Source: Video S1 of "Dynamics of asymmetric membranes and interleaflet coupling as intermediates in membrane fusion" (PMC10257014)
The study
The authors put two kinds of synthetic giant unilamellar vesicles (GUVs) together, add 30 nm silica nanoparticles, and film what the membranes and their lipids do. There are no cells.

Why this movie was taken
It is a basic test of how the nanoparticles act on a pair of unlike vesicles. One GUV is DOPC, a liquid-disordered membrane, labelled with Rh-DOPE (red), a dye that prefers disordered membrane. The other is DPPC:cholesterol 7:3, a liquid-ordered membrane, labelled with naphthopyrene (cyan), a dye that prefers ordered membrane. Overlapping red and cyan signal looks whitish. The nanoparticles (25 µg/mL) are not labelled. Single merged panel, live confocal imaging at room temperature, 40x oil objective. The printed clock runs from 0 to 30.159, read as seconds because this matches the stated 3.33 frames per second (about 0.3 s per frame, 101 frames). Scale bar 10 µm.

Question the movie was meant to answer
With nanoparticles present, what happens to the two vesicles over time, and where does each dye end up?

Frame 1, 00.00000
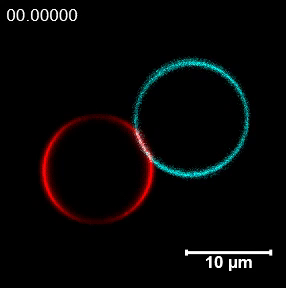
Two synthetic vesicles are stuck together but still chemically separate. Each is a single closed bilayer around water, about 12 to 13 µm across, with no proteins or energy supply, so anything that happens must come from adhesion, membrane tension and lipid packing. The DOPC vesicle has kinked, unsaturated chains that keep its membrane loose and fluid. In the DPPC:cholesterol vesicle, cholesterol packs between straight, saturated chains, making a thicker, stiffer, ordered membrane. Silica is known to adsorb to phosphocholine membranes, so unseen 30 nm particles could bridge the vesicles or tense and disrupt their bilayers. The experiment asks whether the pair merely adheres, hemifuses (outer leaflets join), fuses fully or ruptures, and whether lipids then mix or sort by phase.

At present the two dyes overlap along about 4 µm, though blur widens this band; the true contact is probably nearer 2 µm. There the ordered vesicle stays round and the DOPC membrane is dented by about 0.2 µm, so adhesion is strong enough to deform the disordered membrane, perhaps with particle help. Neither dye has visibly spread around the partner, so there is no sign of lipid exchange, and the unbroken contact wall argues against full fusion. The uneven Rh-DOPE ring probably reflects polarised excitation of oriented dye rather than domains.

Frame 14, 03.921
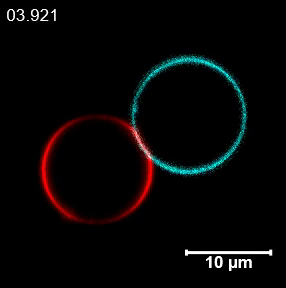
The two vesicles stay adhered without fusing, and their lipids remain separate over these four seconds. The DPPC:cholesterol vesicle shifts by about 0.4 to 0.5 µm, while the distance between the two centres holds steady, so adhesion holds as the pair moves. Both bilayers keep their size and outline, with no sign of rupture.

Lipids in a fluid bilayer typically diffuse several micrometres in this time. Naphthopyrene could therefore have started spreading through the DOPC membrane if the outer leaflets had joined, yet each dye still meets the other only at the contact and its intensity there is steady. This argues against a hemifusion neck, though weakly, because each dye's phase preference would also hold it back.

The contact keeps bowing into the DOPC vesicle, which suggests higher tension and pressure in the ordered one. A small patch richer in naphthopyrene slides about 2 to 3 µm along the ordered membrane away from the contact centre, and faint Rh-DOPE spots come and go on the DOPC membrane, the last one far from the contact. These are probably small attached or budded lipid bodies carried along by the fluid membranes.

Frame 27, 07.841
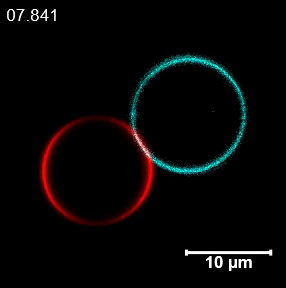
The pair remains in a stable, adhered but unfused state. The contact stays close to 4 µm long and still bows into the DOPC vesicle, so adhesion and membrane tension appear near balance, with no sign that any particles present are steadily widening the contact. Both vesicles keep their size and smooth outline, so neither is visibly losing membrane area or rupturing.

Rh-DOPE and naphthopyrene still overlap only at the contact. After nearly eight seconds, that strengthens the case against an open hemifusion neck, although phase preference could still hide slow or sparse exchange. Fusion probably faces an energy barrier that adhesion alone has not overcome.

The Rh-DOPE thickening noted earlier was gone within about 0.6 s, so it was probably passing lipid or a brief fluctuation, not a stable bud. A faint speckle late in the ordered vesicle's lumen could be enclosed lipid drifting through focus, but is too weak to interpret.

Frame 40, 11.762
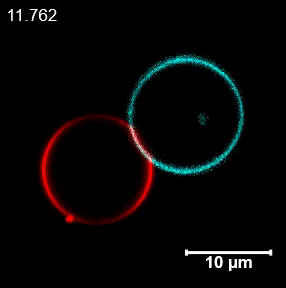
The two membranes are now adhering over a larger area: their overlap lengthens from about 4 to nearly 5 µm, mostly after 10.5 s. The vesicle centres move about 0.35 µm closer, and the ordered vesicle, still round, presses further into the DOPC one, doubling its dent to about 0.4 µm. This weakens my earlier reading of near balance. Adhesion energy, possibly from nanoparticle bridging, is probably outcompeting the tension that resists flattening, and the DOPC membrane does nearly all the bending.

Closer contact has not produced visible lipid exchange. Each dye still stays on its own vesicle outside the contact, neither dye changes in intensity at the contact, and the separating wall remains.

Rh-DOPE briefly thickens on the DOPC membrane at the edge of the contact around 8.1 to 8.4 s. A compact Rh-DOPE spot then appears away from the contact between 9.0 and 9.7 s, and stays for at least two seconds. It could be a bud or lipid clump holding membrane displaced by adhesion or particles, or existing lipid carried into the focal plane. The naphthopyrene body in the ordered vesicle's lumen fades and returns, supporting enclosed lipid or a small vesicle drifting through focus.

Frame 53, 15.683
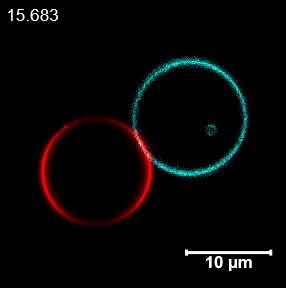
The adhered pair relaxes apart and then begins to exchange lipid at the contact, probably by hemifusion, the joining of the two outer leaflets. The centres separate by about 0.45 µm from 12 s on and the DOPC dent mostly disappears, so the earlier gain in contact was reversible. From about 14.5 s, naphthopyrene starts to dim at the rim of the contact, then across it, falling to roughly 63% of its earlier level by 15.7 s, while the rest of the ordered membrane keeps its signal. Rh-DOPE at the contact rises by about 15% over the last second. Loss of the ordered dye with gain of the disordered one fits DOPC lipids replacing the ordered vesicle's outer leaflet there. Energy transfer between dyes brought closer together could contribute, but the tighter contact at 12 s produced no such change. Both vesicles keep their size and the wall remains, so their lumens have not joined.

The naphthopyrene body now resolves as a small closed ring, about 1.3 µm across, confirming a vesicle trapped in the ordered vesicle's lumen; its wandering fits Brownian motion. The Rh-DOPE spot slides about 2 µm along the DOPC membrane, blurs and is gone by 15.7 s. It was probably a mobile bud or attached lipid leaving focus, though reabsorption or detachment remains possible.

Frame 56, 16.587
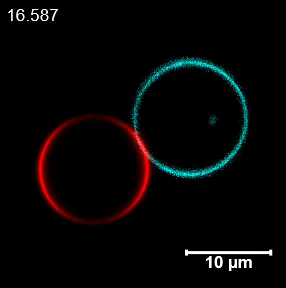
The vesicles now look hemifused: over the whole contact, naphthopyrene has fallen to about half of its earlier level while Rh-DOPE has risen by about 20%. Half is what the ordered membrane should show if its outer leaflet has lost the ordered dye to DOPC lipids and its inner leaflet still keeps it. The dimmed stretch spans about 4 to 5 µm and ends near the contact edges. Elsewhere the ordered membrane keeps its naphthopyrene and shows no Rh-DOPE, so the exchanged lipid probably stays as a disordered patch and does not mix into the ordered phase. The wall persists, so water has not yet been shared. Energy transfer between dyes in very close leaflets could exaggerate the change.

The centres separate by a further 0.15 µm, and the DOPC membrane is no longer dented but bulges slightly toward its partner. The join therefore holds without pressing the vesicles together, as expected if merged leaflets, rather than adhesion alone, now link them. Both bilayers stay round elsewhere, closed and unchanged in size.

The trapped vesicle moves about 1.2 µm through the ordered vesicle's lumen and shrinks from a ring to a fuzzy spot, as expected if it is drifting out of focus.

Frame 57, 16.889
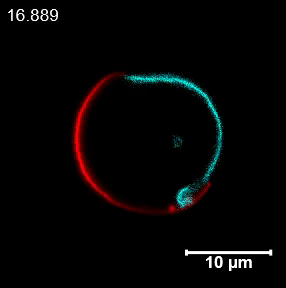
The two vesicles fuse completely between these two frames, in about 0.3 s or less. The wall between them is gone, and a single membrane about 16 µm across now encloses both lumens. Because naphthopyrene at the contact had already fallen by half over the two seconds before, a pore probably opened in a hemifused contact; the pore itself is not resolved. Silica particles may have brought the bilayers together or stressed them. The trapped vesicle lies nearly 5 µm from its last position, probably carried by the mixing water.

Two spheres of about 12 and 13 µm have about 26% more membrane than a sphere of their combined volume needs. The curled, naphthopyrene-rich fold at one junction, beside an Rh-DOPE bead and strip, probably holds some of that excess, perhaps including the torn wall retracting to that side; motion during scanning could distort it.

Rh-DOPE and naphthopyrene still mark opposite sides, but 0.3 s is too short for diffusion to mix them, so phase separation is not yet tested.

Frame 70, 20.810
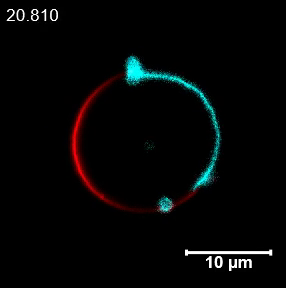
The fused vesicle is settling into one rounder body with two membrane faces. Four seconds allow several micrometres of lipid diffusion, yet Rh-DOPE and naphthopyrene still meet at abrupt borders. This now supports liquid-disordered and liquid-ordered phases coexisting in one bilayer, probably because cholesterol-packed DPPC excludes kinked DOPC. Slow exchange is not ruled out.

Excess membrane is being repackaged on both faces while the diameter stays near 16 µm. Within 0.3 to 0.6 s the curled fold becomes a compact naphthopyrene-rich ball, separated from the ordered edge in this plane. It then slides nearly 2 µm along the DOPC membrane, perhaps as an attached bud or pinched-off vesicle. Several small Rh-DOPE beads appear along the DOPC membrane from about 17.2 s, move along it, and are gone by 19.9 s, so the disordered face probably also holds slack in short-lived buds or folds. From about 18.7 s, a larger naphthopyrene-rich mass develops at the opposite border and projects outward, and a smaller thickening follows at the near edge from about 20.2 s. Both are probably folded ordered membrane that line tension gathers at the borders, or folds rotating into focus.

The trapped vesicle drifts to the middle of the merged lumen, consistent with no wall remaining.

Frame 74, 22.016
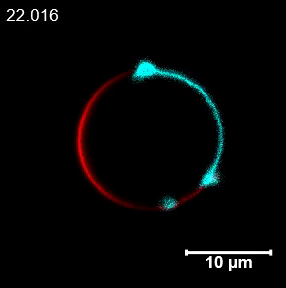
The fused vesicle keeps relaxing, and its surplus ordered membrane gathers into compact masses at the two phase borders. The outward naphthopyrene-rich projection shortens from about 3.3 to 2.3 µm, mostly by 21.7 s, while the tapered thickening at the other border becomes a denser knot with slight Rh-DOPE overlap. Line tension and bending elasticity probably pull the loose folds together, though rotation through focus could also shorten the projection. The flattened ordered arc becomes more evenly curved and the outline slightly rounder, as expected if tension is evening out.

Rh-DOPE and naphthopyrene still occupy opposite faces with no visible blending, now five seconds after fusion, strengthening the case for coexisting phases.

The naphthopyrene-rich ball dims and shrinks at 21.4 s, then regains nearly its full size by 21.7 s at the same place on the DOPC membrane, so it is probably moving in and out of focus while still attached or closely adhered. The trapped vesicle drifts about 2 µm, then fades by 22.0 s, probably by leaving focus.

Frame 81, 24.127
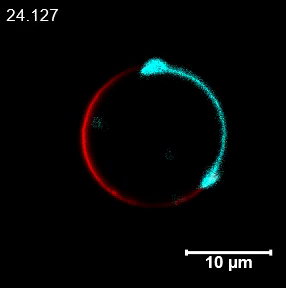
The fused vesicle has reached a slow, nearly settled state: its diameter stays near 16 µm and its two membrane faces persist. The larger naphthopyrene-rich mass flattens along the border, changing from an outward knob to a lens about 3.4 µm long. Surplus ordered membrane is probably spreading along the boundary to reduce bending cost, though a slight turn of the vesicle could contribute. The other mass stays compact, with faint Rh-DOPE overlap suggesting some disordered membrane in its folds.

Seven seconds after fusion, Rh-DOPE could have diffused roughly 10 µm in a typical fluid bilayer, yet its face still ends abruptly at the ordered one, so phase coexistence is increasingly well supported.

The ball on the DOPC membrane fades sharply by 22.6 s but leaves a faint trace, more consistent with losing focus than dissolving. The trapped vesicle reappears, fades and faintly returns. A second faint naphthopyrene body strengthens just inside the DOPC membrane, probably another enclosed vesicle or ordered fragment entering focus, rather than dye spreading through that membrane.

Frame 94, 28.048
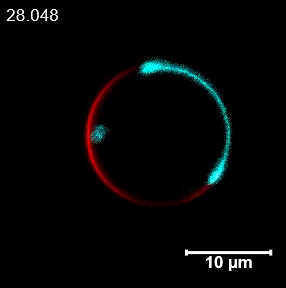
The fused vesicle is smoothing its surplus ordered membrane into its contour while its two faces stay apart. The larger naphthopyrene-rich mass thins gradually from about 1.9 to 1.6 µm and becomes a tapered end of the ordered face. The other knot thins by a similar amount into a slimmer streak along the membrane, and its faint Rh-DOPE overlap weakens. Bending elasticity and tension are probably flattening the folds, perhaps expelling some disordered membrane, though rotation through focus could contribute.

Eleven seconds after fusion, the borders and the 16 µm diameter hold, as expected for stable coexisting phases.

The second enclosed body brightens, shows a dimmer centre at 27.4 s, and is about 2 µm across, so it is probably a small ordered vesicle. It drifts about 1.4 µm along the DOPC membrane and reaches its inner face by 27.4 s. Naphthopyrene does not spread into that membrane, so this looks like close approach or adhesion, not fusion.

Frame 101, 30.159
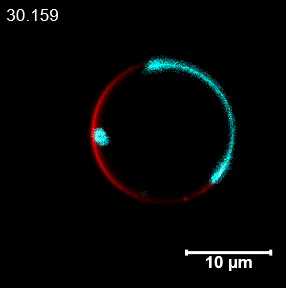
The fused vesicle ends the movie as one closed body with two stable lipid faces. Thirteen seconds after fusion, naphthopyrene still marks about 40% of the contour and Rh-DOPE the rest, with abrupt borders. That is long enough for substantial lipid diffusion, so the ordered and disordered phases probably coexist in one continuous bilayer, each retaining its preferred dye. The larger border mass flattens and spreads a little further along the ordered face, so surplus membrane is still relaxing slowly, while the other changes little and keeps a faint Rh-DOPE overlap.

The small ordered vesicle brightens, probably by moving into focus, and stays against the DOPC membrane as the whole body shifts about 0.6 µm. This favours adhesion over chance approach, and naphthopyrene still does not spread from it. A faint ring flickers near the ordered face, probably the trapped vesicle crossing focus.

The movie thus shows adhesion, about two seconds of hemifusion-like dye exchange at the contact, abrupt full fusion, then sorting rather than mixing. Without a particle-free control, it cannot by itself show that silica caused the fusion.

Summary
Each vesicle was a closed lipid bilayer 12 to 13 µm across, so only adhesion, tension and lipid packing could drive change. Until about 14.5 s they stayed stuck together without visible lipid exchange. The ordered vesicle stayed round and dented the DOPC one, most deeply at 11.8 s (about 0.4 µm), before the pair relaxed apart. From 14.5 to 16.6 s, naphthopyrene at the contact fell to about half, starting at its rim, while Rh-DOPE there rose by about 20%. This fits hemifusion, with DOPC lipids replacing the ordered vesicle's outer leaflet. Between 16.587 and 16.889 s they fused completely: the wall vanished and one membrane enclosed both lumens. The merged vesicle, about 16 µm across, is close to the 15.8 µm expected if all the water was kept, so little probably leaked.

Fusion left about a fifth of the combined membrane surplus. Short-lived Rh-DOPE beads appeared on the disordered face, and naphthopyrene-rich folds gathered at both borders by 22.0 s and flattened by 30.2 s, probably through tension and bending elasticity. Rh-DOPE and naphthopyrene kept separate faces, probably because loosely packed DOPC and cholesterol-packed DPPC coexist as distinct phases in one bilayer.

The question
The two vesicles adhere, probably hemifuse for about two seconds, fuse fully and become one two-faced vesicle. Frames from 14.5 to 16.587 s show the exchange at the contact; frames 16.587 and 16.889 show the fusion. From 16.889 to 30.159 s, Rh-DOPE stays on the disordered face (about 60% of the contour) and naphthopyrene on the ordered face and its bodies, apart from faint overlap in one fold.

The movie answers the descriptive question clearly, but the mechanism only partly. The halved naphthopyrene is indirect evidence of merged outer leaflets, and energy transfer between the dyes could add to it. The pore opened too fast to see. The dyes report partitioning, so slow or sparse exchange of unlabelled lipids could be missed. One pair, unlabelled particles and no particle-free control cannot show that silica caused fusion.

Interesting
1. The ordered membrane seems to supply nearly all the lasting surplus. Both vesicles started similar in area, yet a cap spanning about 42% of the contour holds roughly 38% of the surface. Stiff ordered membrane may fold or shed at the border. Moderately sure, because one section may miss the cap's true size; z-stacks before and after fusion would measure area.

2. Lipid exchange began after the dent had relaxed, not when the vesicles pressed hardest, and it started at the contact's rim. Stress or defects at the edge may matter more than contact area. Other work finds that tension hinders the first joining of leaflets but helps later pore formation (PMC7615193). The timing is clear in this pair, but the link is a guess; kilohertz imaging, many pairs and micropipette-controlled tension could test it.

3. The small ordered vesicle met the DOPC membrane's inner face by 27.4 s and stayed without visible fusion. Particles may be scarce inside, or a small vesicle may lack enough tension. Fairly sure of close contact, unsure of cause; fluorescent particles, placed inside or outside, would separate these ideas.

